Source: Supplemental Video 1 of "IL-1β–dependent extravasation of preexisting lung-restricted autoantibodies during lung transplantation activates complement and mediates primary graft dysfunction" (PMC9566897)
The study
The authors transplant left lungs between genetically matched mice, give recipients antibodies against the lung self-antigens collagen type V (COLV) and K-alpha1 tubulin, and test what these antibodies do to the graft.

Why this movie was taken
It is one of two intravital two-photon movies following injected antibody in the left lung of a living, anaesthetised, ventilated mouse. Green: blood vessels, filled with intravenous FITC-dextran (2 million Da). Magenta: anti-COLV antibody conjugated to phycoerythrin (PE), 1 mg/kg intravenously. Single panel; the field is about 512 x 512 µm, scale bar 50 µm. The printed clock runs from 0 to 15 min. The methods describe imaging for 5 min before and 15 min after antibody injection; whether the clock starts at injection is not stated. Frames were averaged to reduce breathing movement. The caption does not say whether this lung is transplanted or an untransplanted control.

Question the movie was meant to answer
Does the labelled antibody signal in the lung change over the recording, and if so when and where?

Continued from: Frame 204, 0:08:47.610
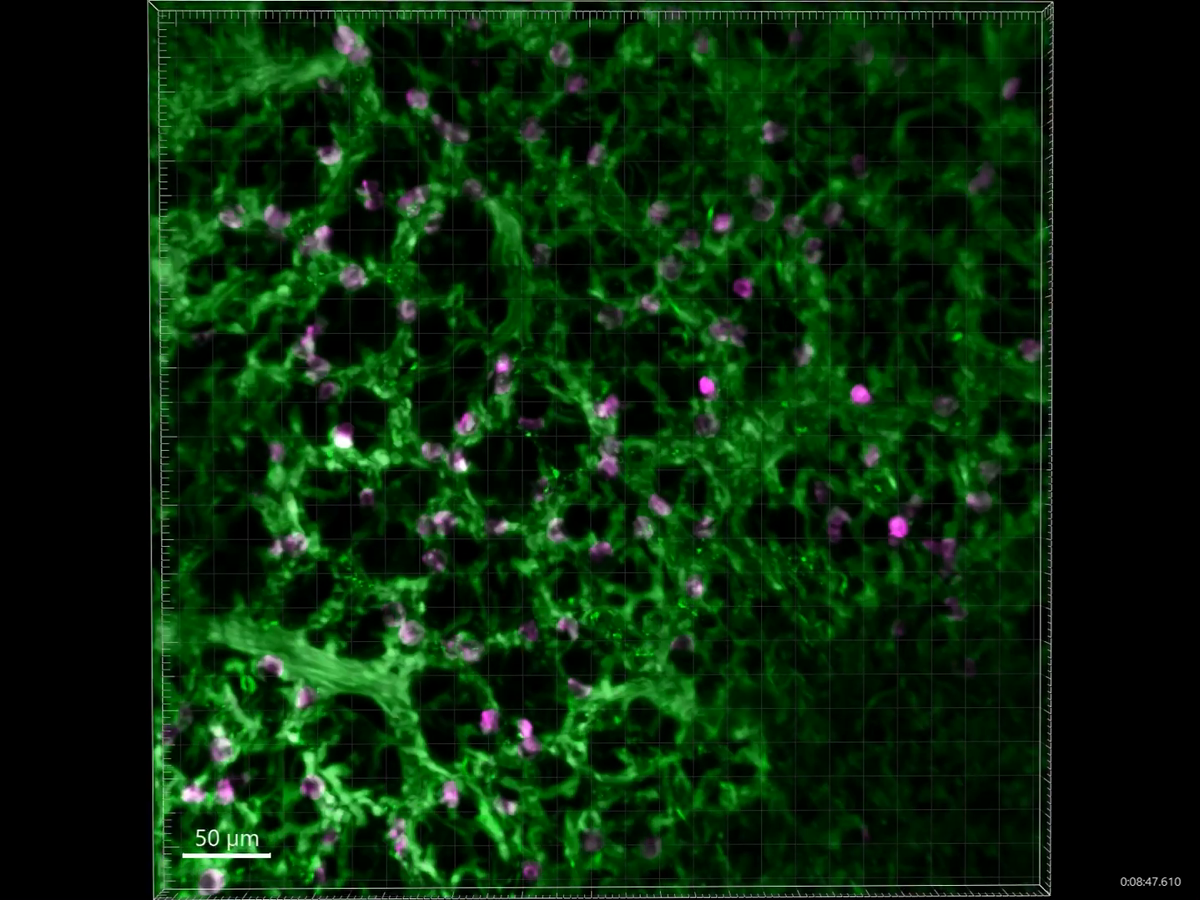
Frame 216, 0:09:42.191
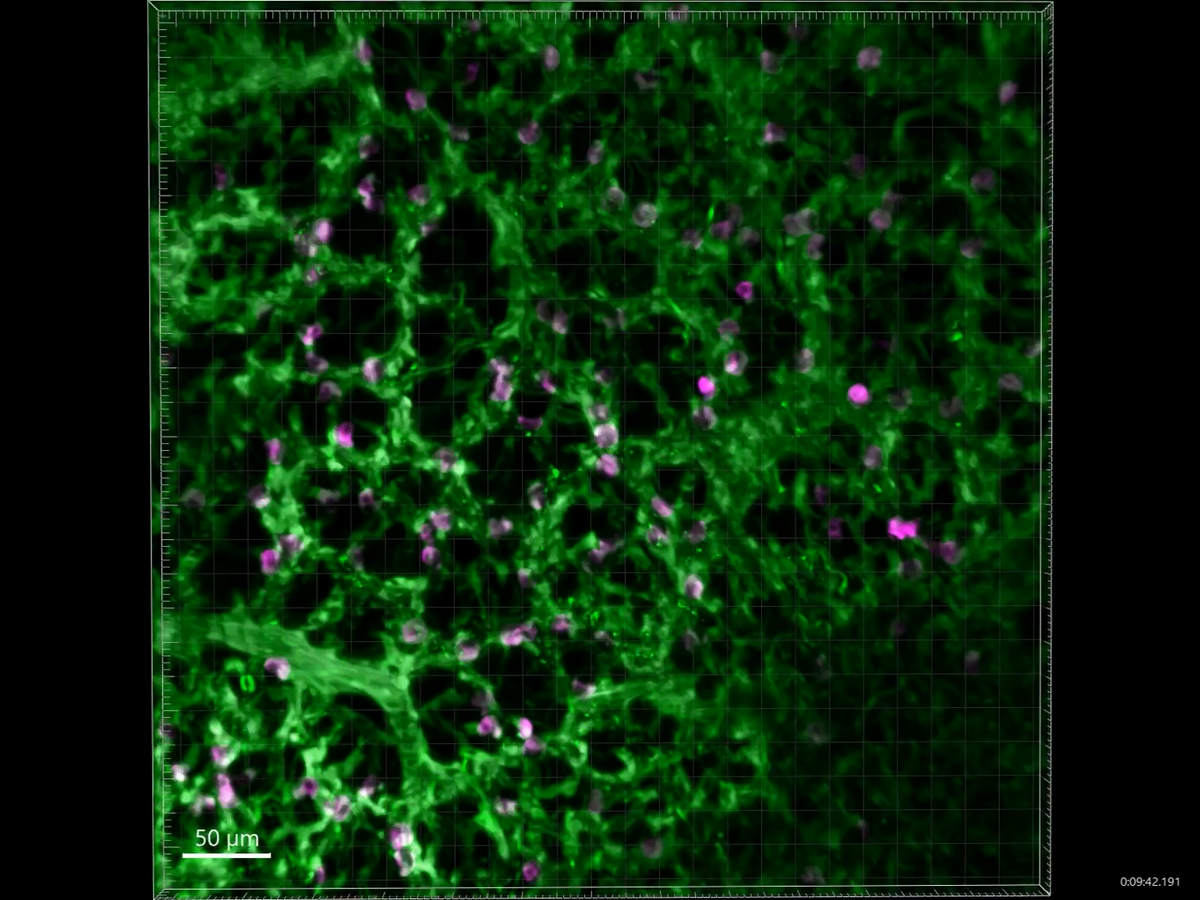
Leukocytes bearing anti-COLV antibody probably keep rearranging in the capillaries around a fixed group, with changes seen in the images of 9:15 and 9:42. By the first, a PE-positive cell just below the wide vessel disappears and one appears farther along the same margin, only to go by 9:42. Crawling along the wall or exchange of separate cells could both explain this. In a septum above the vessel, PE-positive cells line up by 9:14 and are more spread out by 9:42, again fitting queuing and release.

The brightest cell keeps its place, but by 9:42 it looks two-lobed: another labelled cell may have come to lie against it, or it may be stretching along its septum. The other intense cells and the cell at the vessel margin also stay.

Free antibody keeps leaving the plasma: PE relative to dextran in the wide vessel is down to about 0.28, while the bright stationary cells have not dimmed, so bleaching or lower detection is an unlikely cause. Clearance or capture elsewhere would fit. A capillary-rich septum brightens at 9:42, so depth shifts still contribute. Labelled cells turn over without build-up; PE forms no obvious matrix sheet, and airspaces remain free of visible dextran flooding.

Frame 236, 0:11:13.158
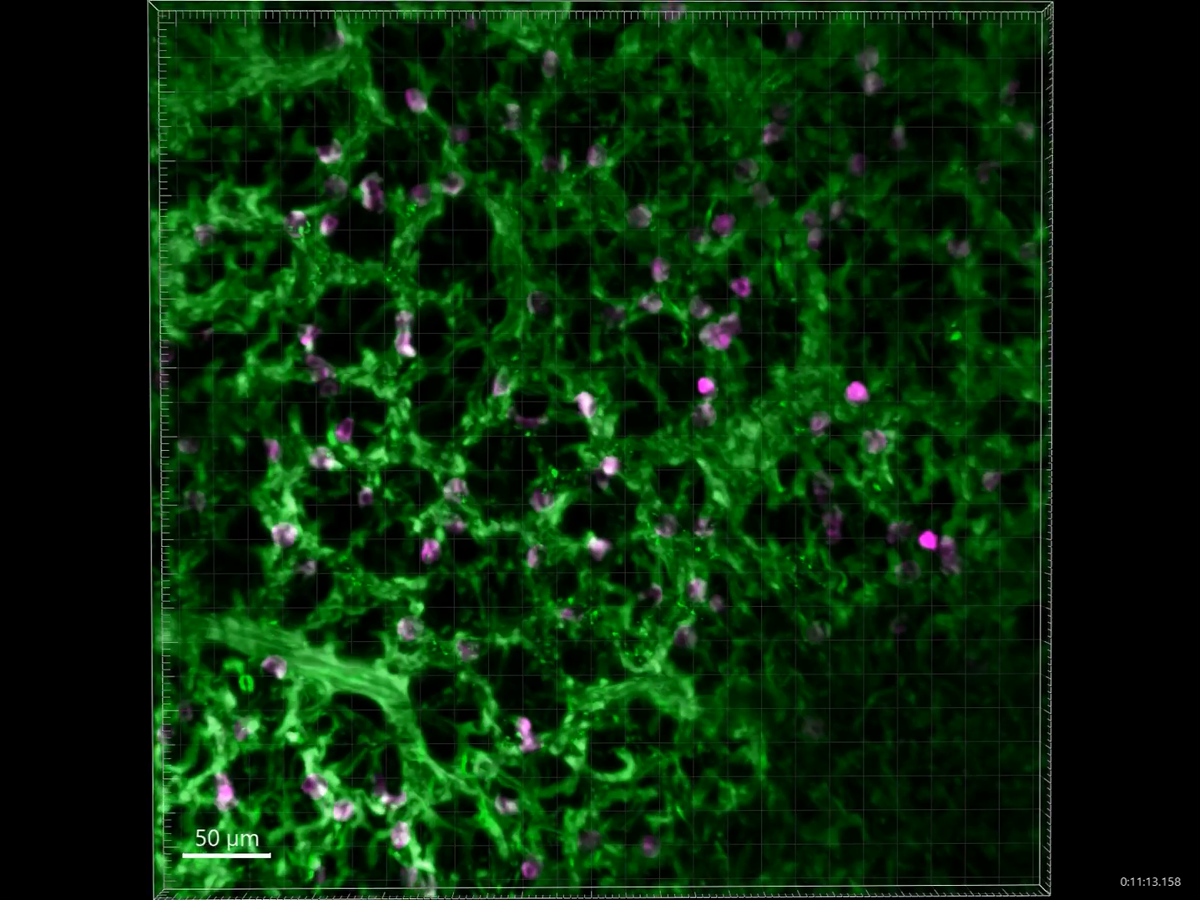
The brightest antibody-bearing cell is not permanently fixed: between the images of 9:42 and 10:09 it shifts roughly 15 µm along its septum, then holds to 11:13. Two other intense cells and the one at the wide vessel's margin barely move, so a general lung shift does not explain it; a leukocyte crawling or slipping along a capillary probably does. Its two-lobed look just before may have been this cell stretched or blurred in mid-move. A dimmer labelled body remains near the old place, so a separating pair is also possible.

Other leukocytes probably keep queuing and releasing. Three PE-positive cells lined up in a central septum thin out, leaving one clear cell by 10:27; by 10:54 a bright elongated body lies farther up that septum. Another elongated body appears beside an airspace and persists, fitting cells squeezed by narrow capillaries or overlapping pairs. A group in the septum beyond the wide vessel's end disperses by 10:54.

Some septa refocus too. PE in the wide vessel's plasma continues to fall relative to dextran, to about 0.24. I see no net build-up, matrix-like PE sheet or dextran flooding.

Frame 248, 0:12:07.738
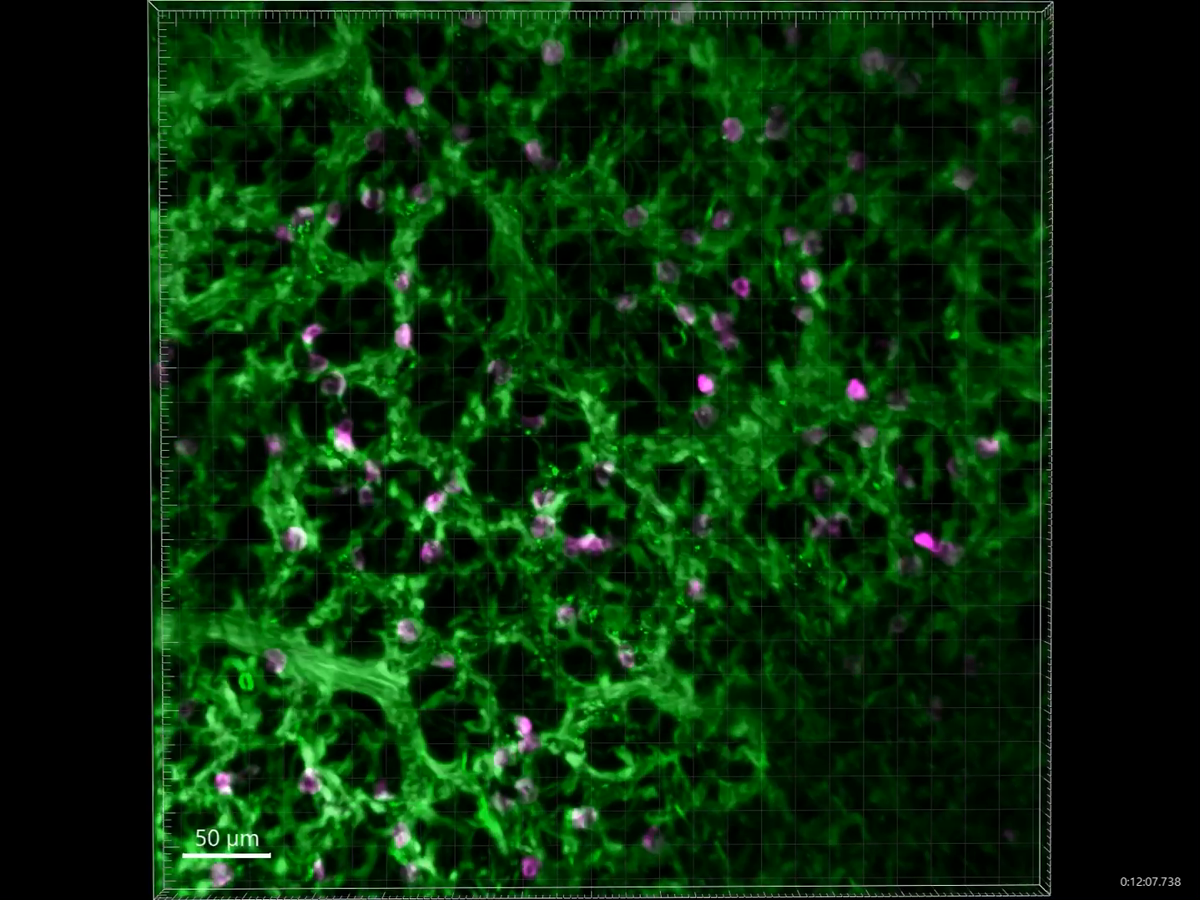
Leukocytes bearing anti-COLV antibody probably still move through the capillaries in short stops, and the brightest one may be changing shape. It stays compact to 11:58, then looks elongated by 12:07 with almost no displacement, while two other intense cells keep their places. That fits a leukocyte beginning to crawl or squeeze along its capillary, though blur or a slight tilt could mimic it.

In a central septum, two adjacent PE-positive cells appear by 11:49; by 12:07 a PE-positive body about 25 µm long lies along a nearby alveolar wall. It is too long for a typical rounded leukocyte, so it is probably cells queued end to end, or one stretched or moving during averaging.

Other turnover is mostly depth: between 11:22 and 11:40 the cell at the wide vessel's margin vanishes while a bright cell and its feeding capillary appear below, and both changes reverse by 11:49. I see no net build-up, matrix-like PE sheet or dextran flooding.

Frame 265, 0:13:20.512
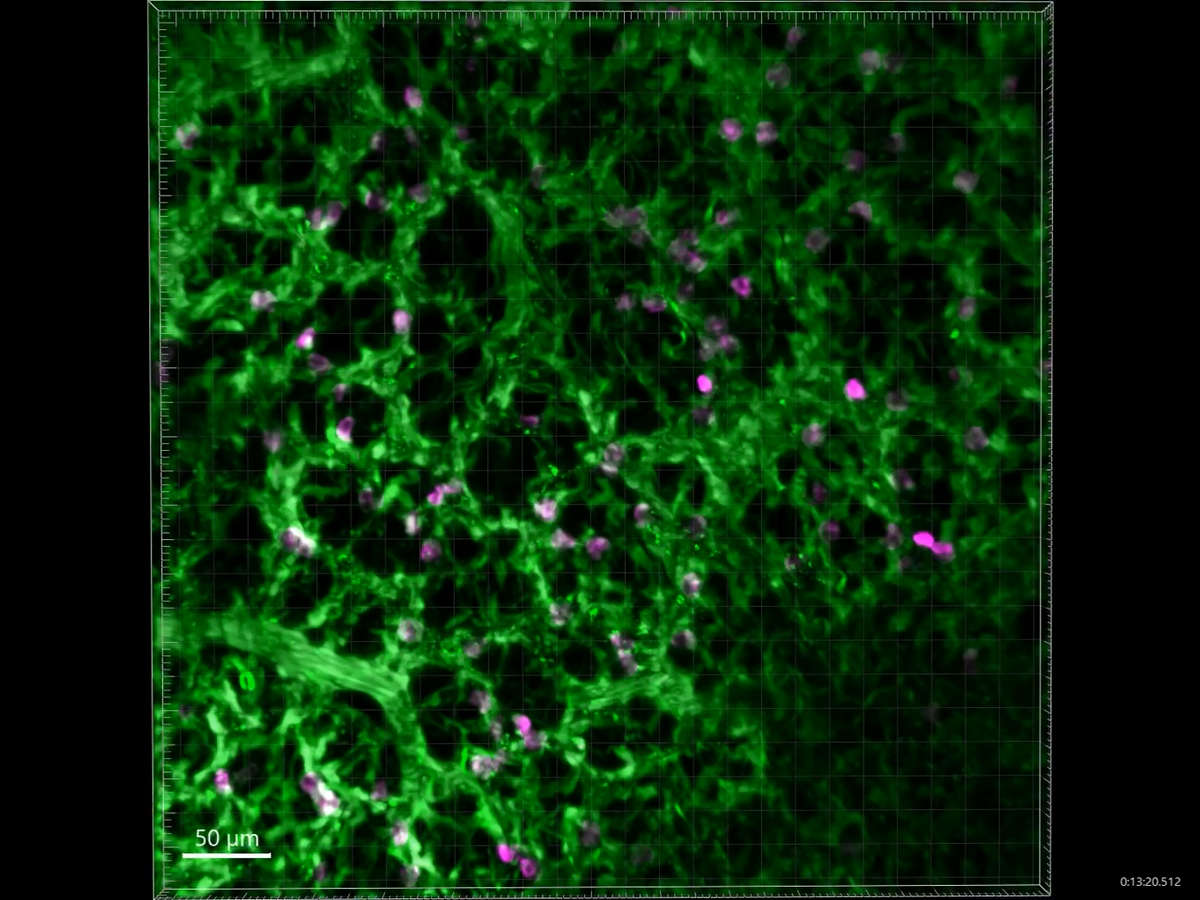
Leukocytes bearing anti-COLV antibody probably continue to queue and separate in the capillaries, mainly in two steps: between 12:16 and 12:35, and between 12:53 and 13:11. The long PE-positive body on the alveolar wall persists to 12:53, then resolves into two separate cells by 13:11, so cells queued end to end now look likelier than one stretched cell. Elsewhere the opposite occurs: a cell above the wide vessel gains a neighbour by 12:35, which remains, and another bright cell low in the field gains one by 13:11. Successive leukocytes held at the same narrow segments would fit.

The brightest cell barely moves while an adjoining PE-positive body becomes clearer, so the shape change I suggested may partly be a neighbour lying against it. Two other intense cells hold still.

The vessel-margin cell is gone by 13:11, but nearby capillaries refocus and it has returned before, so departure is unproven. I see no clear net build-up, matrix-like PE sheet or dextran flooding.

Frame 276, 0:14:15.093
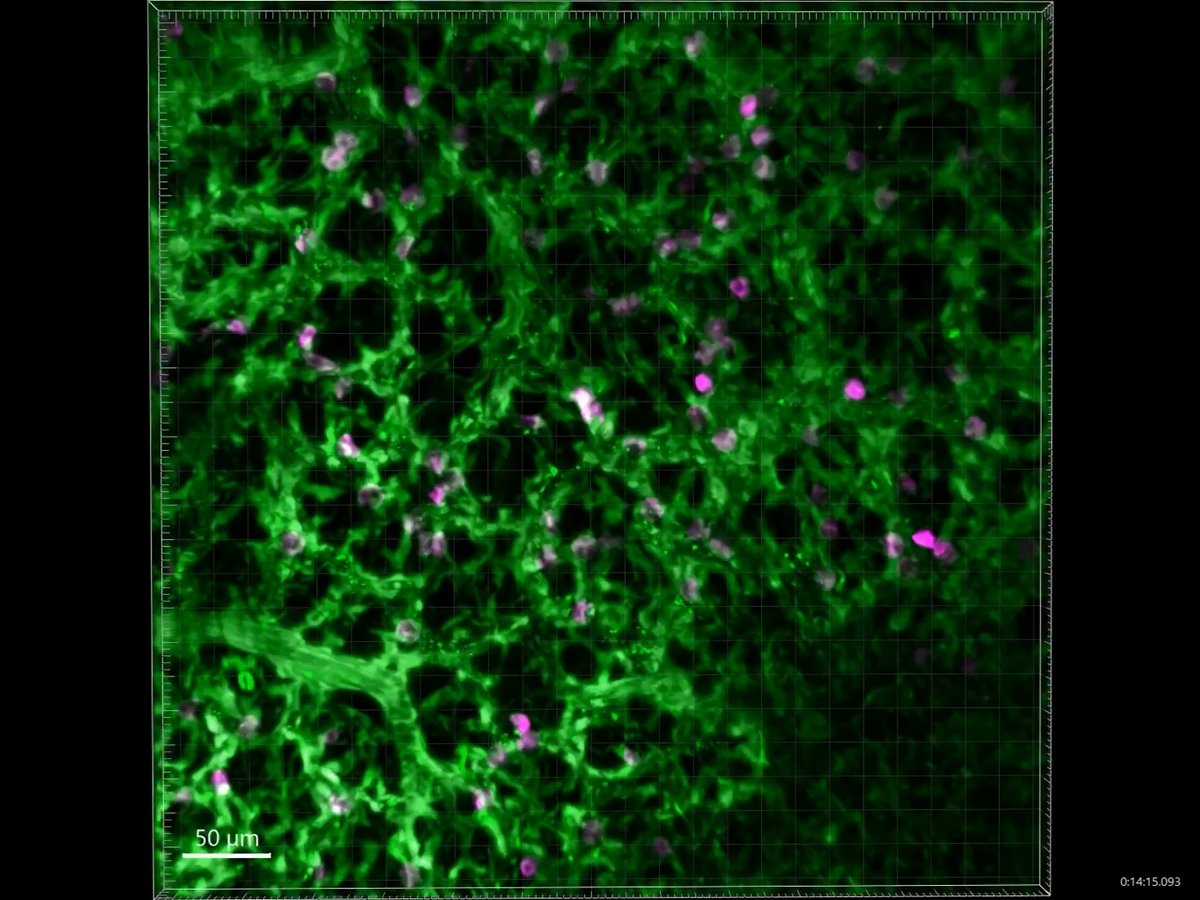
Leukocytes bearing anti-COLV antibody are probably starting to collect at one site, on the far side of the field from the wide vessel. Two labelled cells lie there at 13:20. The brighter one moves about 13 µm between the images of 13:30 and 13:48 and looks brighter, and by 14:15 at least four labelled cells sit close together. Cells collecting at a capillary junction would fit; better focus could explain the brightening but not the move.

Elsewhere, leukocytes keep exchanging places around a few firmly held cells. The bright cell low in the field loses its recent neighbour by 13:29 but stays in place to 14:15, so the neighbour's departure is more convincing than a loss of focus. Above the wide vessel, a pair gives way to a close group of four PE-positive cells by 14:15, and a bright elongated body appears in a central septum, probably adjoining or deformed cells.

The brightest cell and its adjoining PE-positive body hold together throughout, supporting a resting neighbour rather than one cell changing shape. Two other intense cells stay too. A ringed cell just above the wide vessel fades from 13:47 to 14:05 and returns at 14:15, so depth still contributes. I see no net build-up over the whole field, matrix-like PE sheet or dextran flooding.

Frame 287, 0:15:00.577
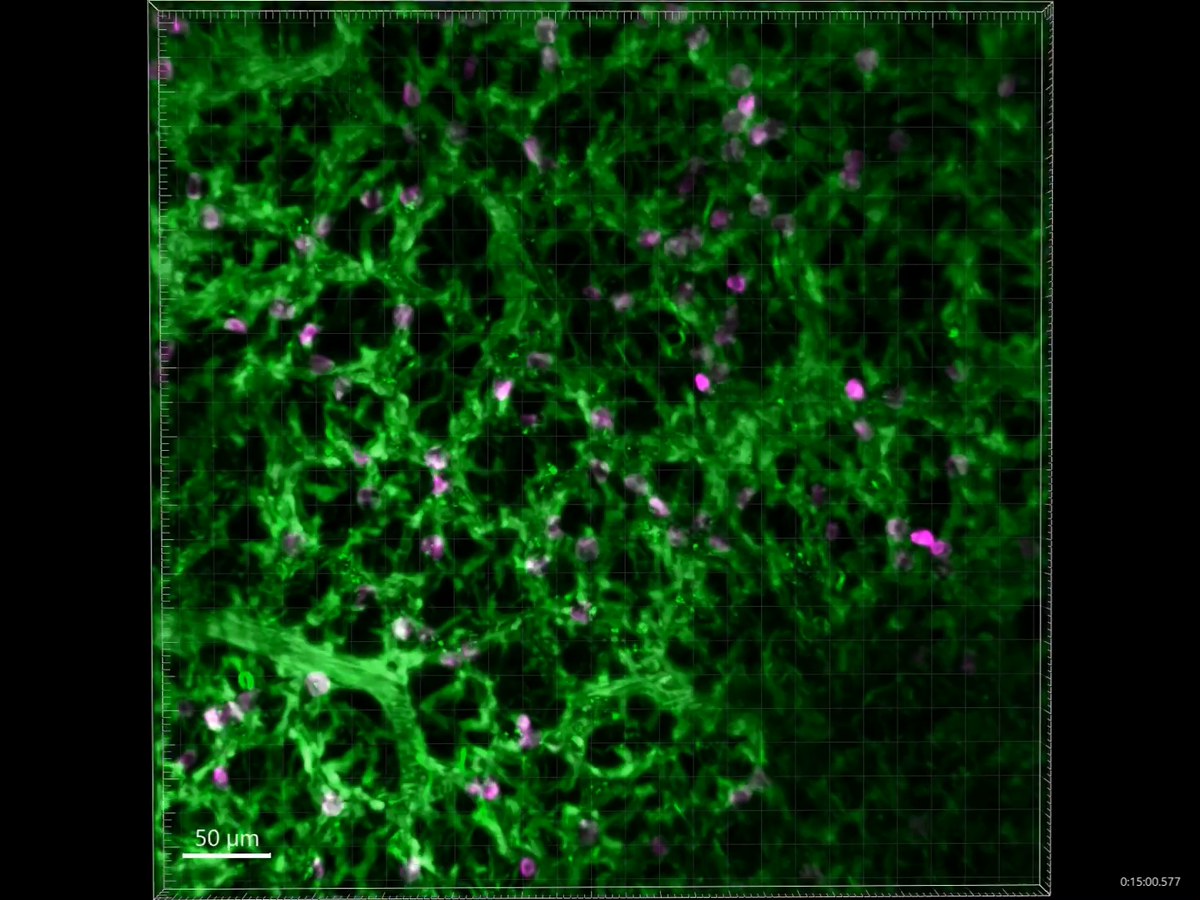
Leukocytes bearing anti-COLV antibody probably still stop and move on in the capillaries at 15 min, around a few cells that hold firm. By 14:42 the bright elongated body in the central septum has gone, while a PE-positive cell appears in a septum about 50 µm away; whether it is the same cell cannot be told. By 15:00 a rounded cell sits against the wide vessel's lower margin, others gather just below it, and the ringed cell above gains neighbours. The cluster on the far side of the field has grown to about six labelled cells. The wide vessel stays recognisable, so arrival is likely, though septa refocus too. The brightest cell, its adjoining body and two other intense cells stay in place.

Free antibody in plasma has dropped: PE relative to dextran in the wide vessel is near 0.2, against about 0.4 at 3:29, while intense stationary cells stay bright. Over this recording labelled cells turn over, and across the whole field bright PE covers less area than at 3:29, with no matrix-like sheet or dextran flooding. In this control lung, that fits COLV remaining largely hidden behind endothelium, but sparse matrix binding could go unseen. COLV recognition and Fc-receptor capture remain unresolved without a control antibody.

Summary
In this ventilated control lung, named as such in the opening title, capillaries carry dextran-filled plasma through thin walls between air-filled alveoli, and leukocytes must squeeze through these vessels. For about five minutes before injection, the walls were perfused and no anti-COLV antibody was detectable. The movie then blends into a second recording with a restarted clock, in which antibody is present from the first images in two forms. Weak, streaked PE fills plasma in the wide vessel and septal capillaries. Stronger PE sits on bodies about 10 µm across, often with dimmer centres, in the alveolar walls. These are probably leukocytes, though resident macrophages or epithelial cells could contribute.

Up to 15:00, a few intensely labelled cells stayed nearly in place, one of them shifting about 15 µm by 10:09. Many dimmer cells appeared, lined up, separated or vanished, as expected of leukocytes pausing in narrow capillaries, although shifts in depth explain some of this. One local cluster grew from two to about six cells after 13:20. Plasma PE fell: relative to dextran in the wide vessel it was about 0.4 at 3:29 and 0.2 to 0.24 by the end. No alveolus was evidently flooded with dextran.

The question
Yes, the signal changes, but not as steady accumulation. PE is absent in the first recording and present in plasma and on wall cells in the second. Its arrival is hidden by the blend, and the brightening up to about 3:00 is that blend, so onset and binding rate cannot be measured. From 3:29 to 15:00, plasma PE falls by roughly 40%, bright PE on cells goes from about 4% to 2.5% of the field, and no continuous label spreads along the matrix. Intense stationary cells do not dim, so bleaching is an unlikely cause. The companion movie, titled as a transplanted lung, behaves differently: bright PE rises from about 5.7% to 7.2% of the field while plasma PE also falls. These are single movies with possibly different display settings, so this is a lead, not a proven effect of transplantation. Known work places COLV outside vessels and reports that transplant injury makes them leaky enough for such antibodies to reach it (PMC11235341). Neither movie shows whether COLV or Fc receptors hold the antibody on cells, because a control antibody is missing.

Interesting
1. Labelled cells differ greatly in PE brightness, and some of the brightest are among the most stationary. In mouse blood, non-classical monocytes carry roughly eight times more of one Fc receptor, FcγRIV, than neutrophils (PMC7013094), so distinct cell types capturing antibody by Fc is a reasonable guess. The brightness difference is clear; the identities are not. Co-staining for Ly6G, Ly6C, CD11c and CD31, with Fc blockade and a PE-isotype control, would test it.

2. Labelled cells return again and again to the same sites, most clearly one dextran-ringed capillary junction that fills and empties at least five times while its surroundings stay visible. Mouse lung capillaries narrower than 5 µm slow neutrophils in other work (PMC12126238). I am moderately confident, since new images come only every 18 to 27 s and depth shifts mimic some events. Faster volumetric imaging with breath gating and a leukocyte reporter would test it.

3. The visible capillary mesh thickens throughout: dark open airspace falls from about 49% of the field at the start to 43% before antibody and 16% at the end. Because the trend begins before injection, antibody cannot have started it. Slow deflation, a drifting depth, capillary filling or early swelling could explain it. The trend is clear, but its cause is uncertain. Airway pressure recording, z-stacks, a smaller dextran and an uninjected lung would separate them.

